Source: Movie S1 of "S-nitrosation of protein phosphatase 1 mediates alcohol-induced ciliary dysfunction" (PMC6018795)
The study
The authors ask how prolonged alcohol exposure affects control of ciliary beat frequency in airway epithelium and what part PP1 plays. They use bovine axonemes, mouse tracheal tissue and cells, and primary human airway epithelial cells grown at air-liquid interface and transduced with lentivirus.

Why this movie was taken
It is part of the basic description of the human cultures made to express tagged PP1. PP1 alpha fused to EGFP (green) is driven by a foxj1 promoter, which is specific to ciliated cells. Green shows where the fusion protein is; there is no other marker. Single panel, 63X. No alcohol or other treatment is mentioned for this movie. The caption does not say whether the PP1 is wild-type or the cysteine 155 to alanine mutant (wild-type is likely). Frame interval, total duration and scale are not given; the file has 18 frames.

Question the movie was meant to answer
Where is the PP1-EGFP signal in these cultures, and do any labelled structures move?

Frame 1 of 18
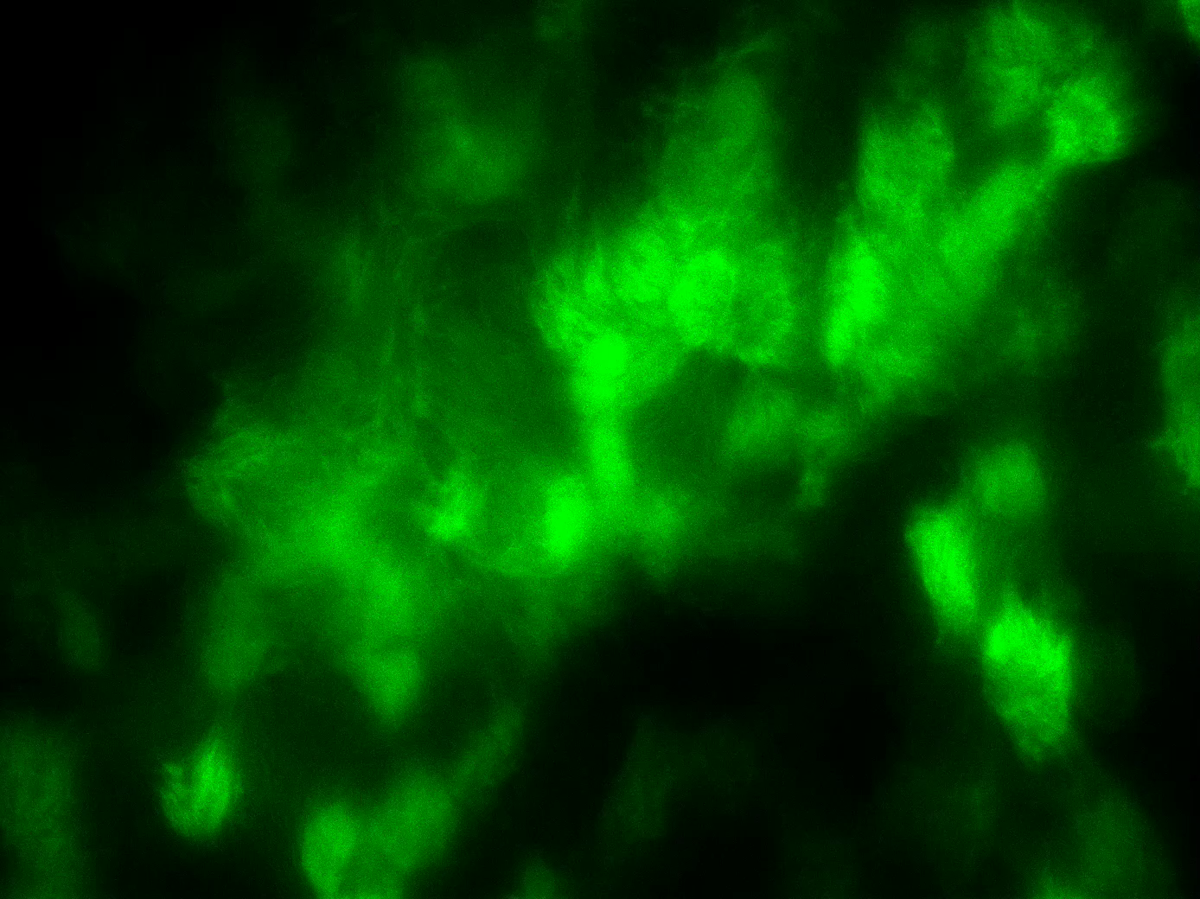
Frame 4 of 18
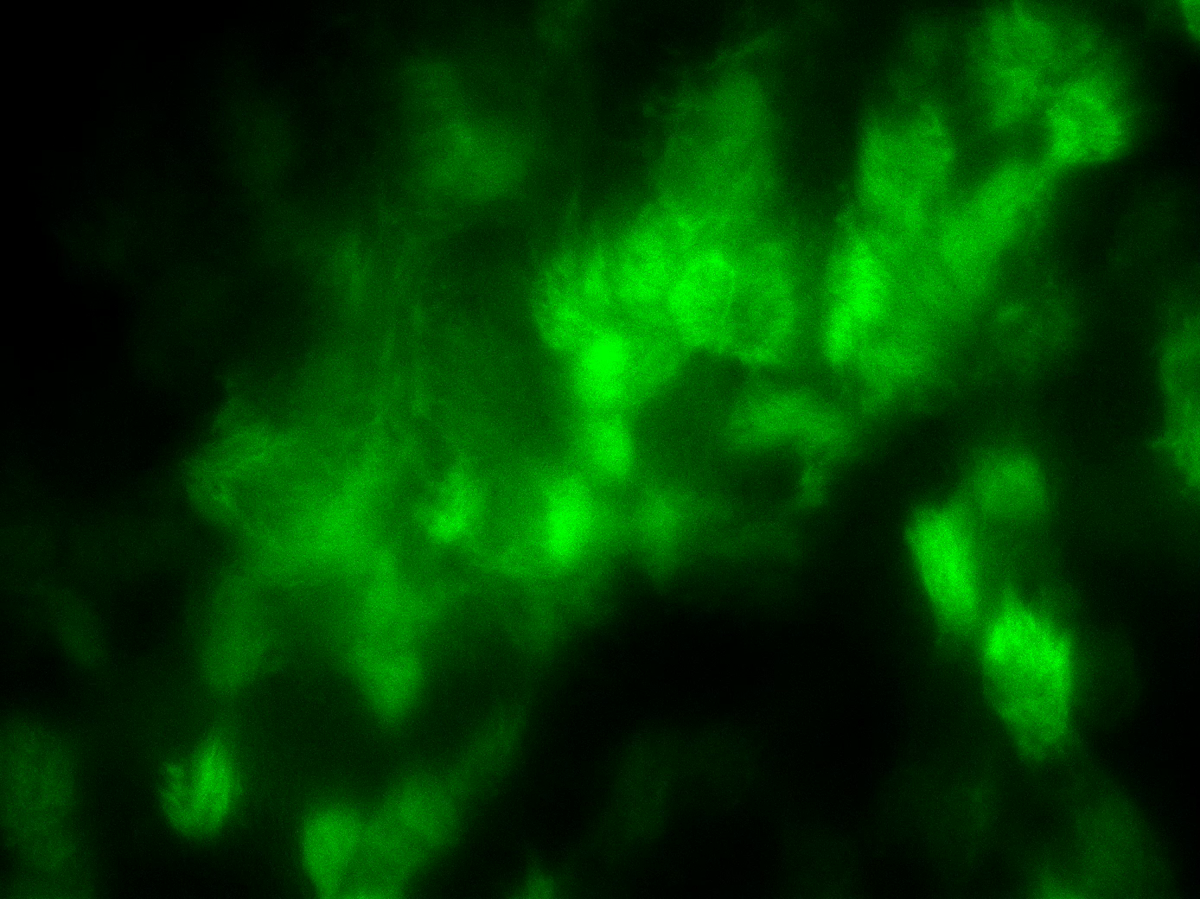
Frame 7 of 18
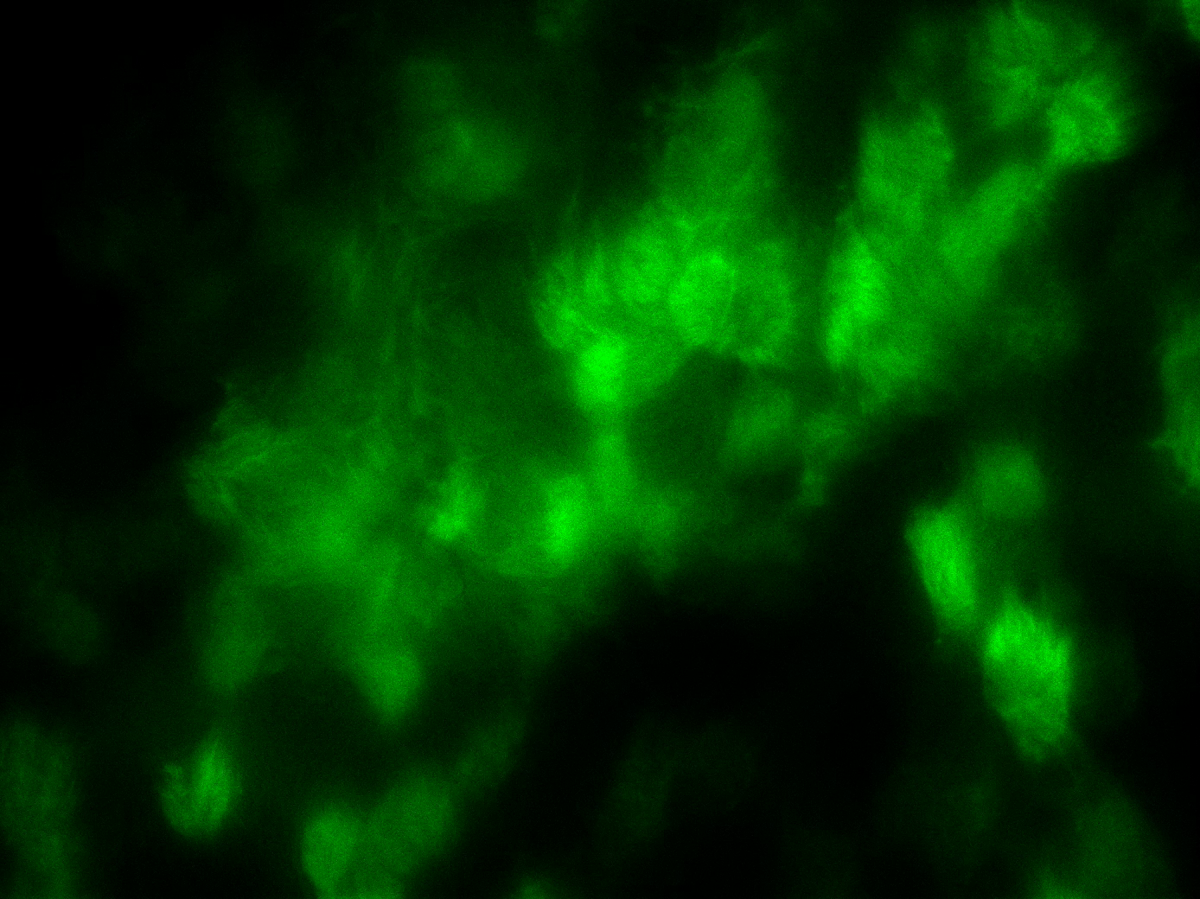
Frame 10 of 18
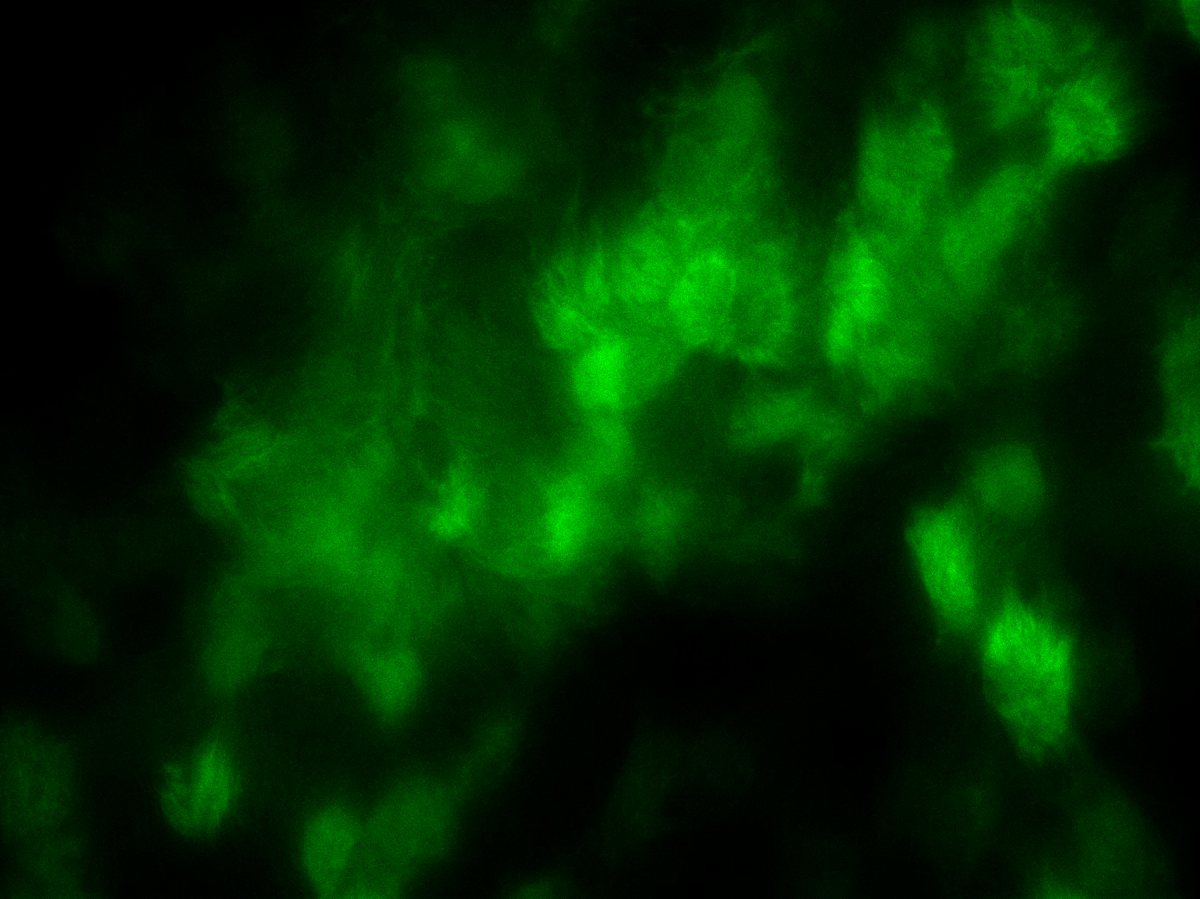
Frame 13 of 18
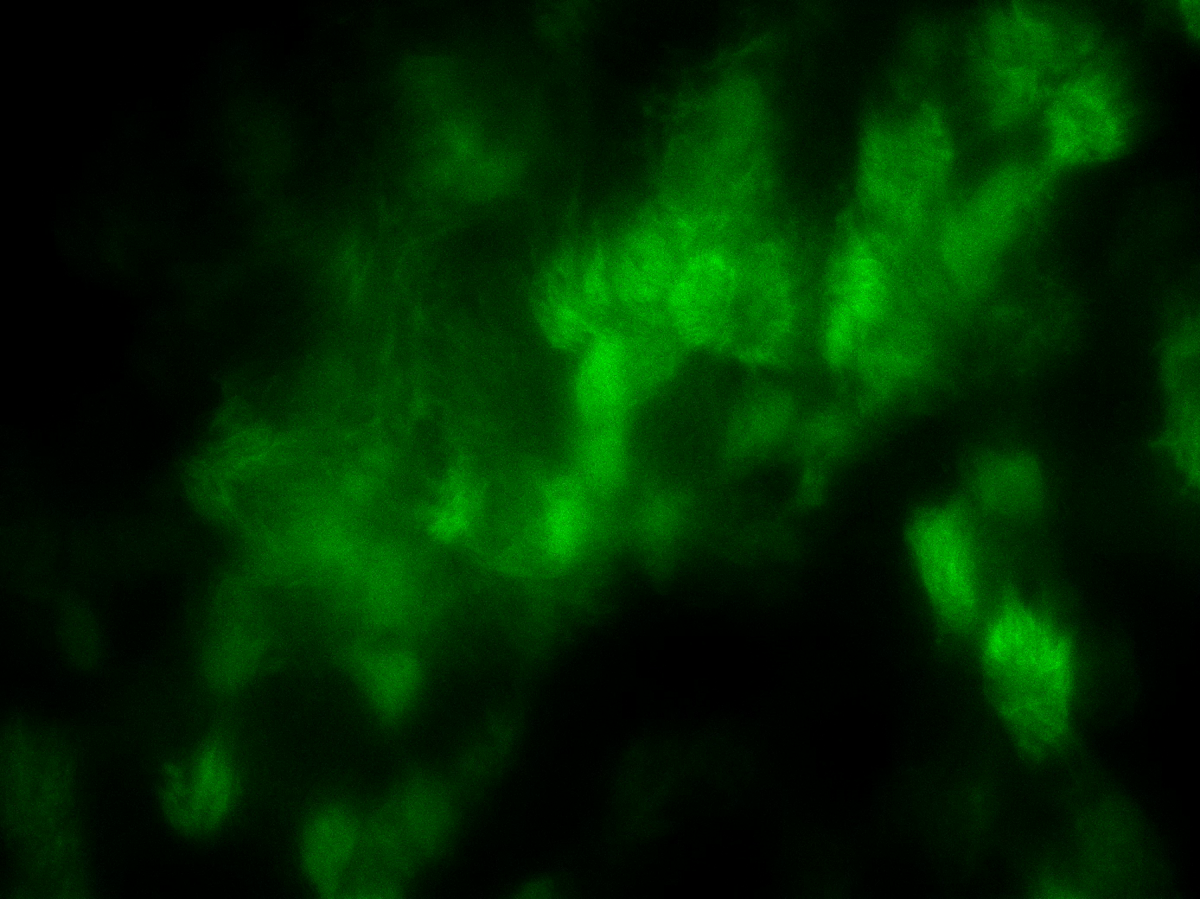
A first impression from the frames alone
The strip's alternate frames form a slow-motion stroke that runs through about half a cycle. Frames: the strip switches pose nearly every frame, but if only even frames are read its pose evolves gradually. It is broad and blunt at 2, pinched with a bright lower end at 4 to 8, slanted and joined at 10, broad and continuous at 12 to 14, long at 16, and long and waisted at 18. Odd frames run the other way, from long and tapered at 5 to 9 through broad at 13 to 15 to a blunt end at 17. Late poses in one series resemble early poses in the other. Inference: a steady beat slightly off one half-cycle per frame (plus an unknown number of whole beats) would do this. The accidental strobe would then contain intermediate poses of the stroke and could reveal its shape without high-speed imaging. An irregular stroke or a real phase jump near frames 10 to 13 is the main alternative.

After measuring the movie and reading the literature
Camera near twice beat rate slows cilia stroke
In one movie, a glowing strip in an airway culture was probably filmed at close to two pictures per ciliary beat (possibly plus whole beats), so odd and even pictures form two slow series that swap poses, but mostly in a few pictures, and a strictly steady beat was not shown.

Cilia beat several times a second, so a slow camera shows a strobed beat. The first reader proposed that one strip was filmed near half a beat per frame, so that odd and even frames form two slow-motion series.

Limits come first. This is one strip, one swap, 18 frames of unknown interval. The strict test, one sinusoid with flat residuals, failed for the strip: prediction errors rise at frames 11-14. A strict 13-frame repeat is not upheld either: in 3 of 3 comparable pairs the late step is larger, though contrast also grows with bleaching. High-speed filming, which would decide, cannot be done here.

The observation itself is confirmed. Strip brightness alternates by 0.09-0.15 log units (residual sd), against 0.003 in two quiet bright regions and 0.018 in a third. The alternation keeps its sign to frame 12, nearly vanishes at 13-14 and inverts afterwards, with no fitted trend needed. In 5 of 5 pairs, poses 13 frames apart are close (0.04-0.08), whereas unlike poses differ by 0.19. But change is uneven: poses hardly move up to about frame 10 and cross between 11 and 15.

Undersampling explains most of it. A constant 0.462 cycles per frame leaves 8% of the main strip signal, while fixed alternation leaves 89%. Predicting frames from similar phase works at 0.464 and fails at 0.5 and in shuffled movies. Of four alternating patches that I picked, 3 of 4 swap and the neighbour does not. Different timing in one movie speaks against a camera cause.

Why the strip crosses fast is open. A beat that dwells at two end poses would do it; so would a phase slip or changing frequency, which fit better by BIC. Simulated steady dwelling beats often give the same advantage, so I put steady beating only slightly ahead. Frame 13 is not well explained as a blend of end poses; frame 14 is only marginal, so captured intermediate shapes are few and a stroke cannot be reconstructed. That the strip is cilia, rather than something rocked by them, is inferred.

The paper uses the movie only to show PP1-EGFP in cilia, and Figures 4 and 5 show no stroke. Movie S2 cannot test it. Nearest known is undersampling of airway cilia; phase-ordered reconstruction, frequency patches and algal phase slips are also in print. This is a real, ordinary sampling effect, useful as a caution when reading the movie frame by frame.

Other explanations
1. Phase slip or gradual frequency change at about frames 12-15, about 33%. For: plateau then fast swap; BIC prefers slip or chirp; 3 of 3 late steps exceed their strict-period equivalents. Against: a dwelling steady beat can mimic the BIC result; the slip model also wins in the smoothly evolving right-edge patch, so it is favoured too easily; one event only.
2. Irregular stroke without stable frequency, about 8%. For: larger late steps. Against: lag-13 recurrence in 5 of 5 pairs and shuffle control.
3. Strip passively rocked by cilia: about 15% as to the mover, compatible with any of the above. For: no cilium marker, single cilia not resolved. Against: the strip swaps while the neighbour patch does not, so that neighbour alone does not drag it.
4. Camera, lamp, interlace, focus or drift: under 2%. Against: quiet static regions, drift under 0.5 px, different swap times in different patches.
5. Bleach or detrending creates the swap: under 2%. Against: it is present in a measure with no fitted trend.

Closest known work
Nearest, opened: PMC9178357 (passages): down-sampled movies of mouse airway and ependymal cilia misread beat frequency when undersampled. Same: aliasing of cilia. Left as new: only that this particular fluorescent movie contains such a slow series with patch-to-patch differences.
PMC6340645 (passages): phase-orders low-rate heart ultrasound to rebuild a cycle. Same principle, other organ.
PMC3555703 (passages): its reference list contains Gray 1930, 'photographic and stroboscopic analysis of ciliary movement'; Gray not read.
PMC9940908 (passages): patches of different beat frequency in zebrafish nose; here patches also differ in apparent frequency.
PMC3973360 (passages): phase slips of coupled Chlamydomonas flagella, like rival 1.
PMC7468155 (passages): fluorescent human airway cilia at 125 fps.
PMC10394421 (passages): CBF maps in ALI cultures.
PMC7616081 (abstract only): beat noise and interbeat fluctuation.

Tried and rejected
Flicker, drift, repeated frames, interlace. Detrending as cause. Strict single sinusoid for the strip. Strict 13-frame periodicity: 3 of 3 late steps larger, so not upheld. BIC choice of slip over steady: not decisive by simulation (a check failed as a script). My earlier claim that frames 13-14 are a distinct third pose is weakened: it used early poses only. With early and late poses allowed, residuals are 0.43 and 0.34, against 0.16-0.25 in frames 1-5, 10 and 11, but 0.28-0.32 at 12, 15 and 16; frame 13 stands out, 14 only slightly. Automatic patch count: not usable. Dim bottom regions not relied on. Absolute Hz and a full stroke: not obtainable.

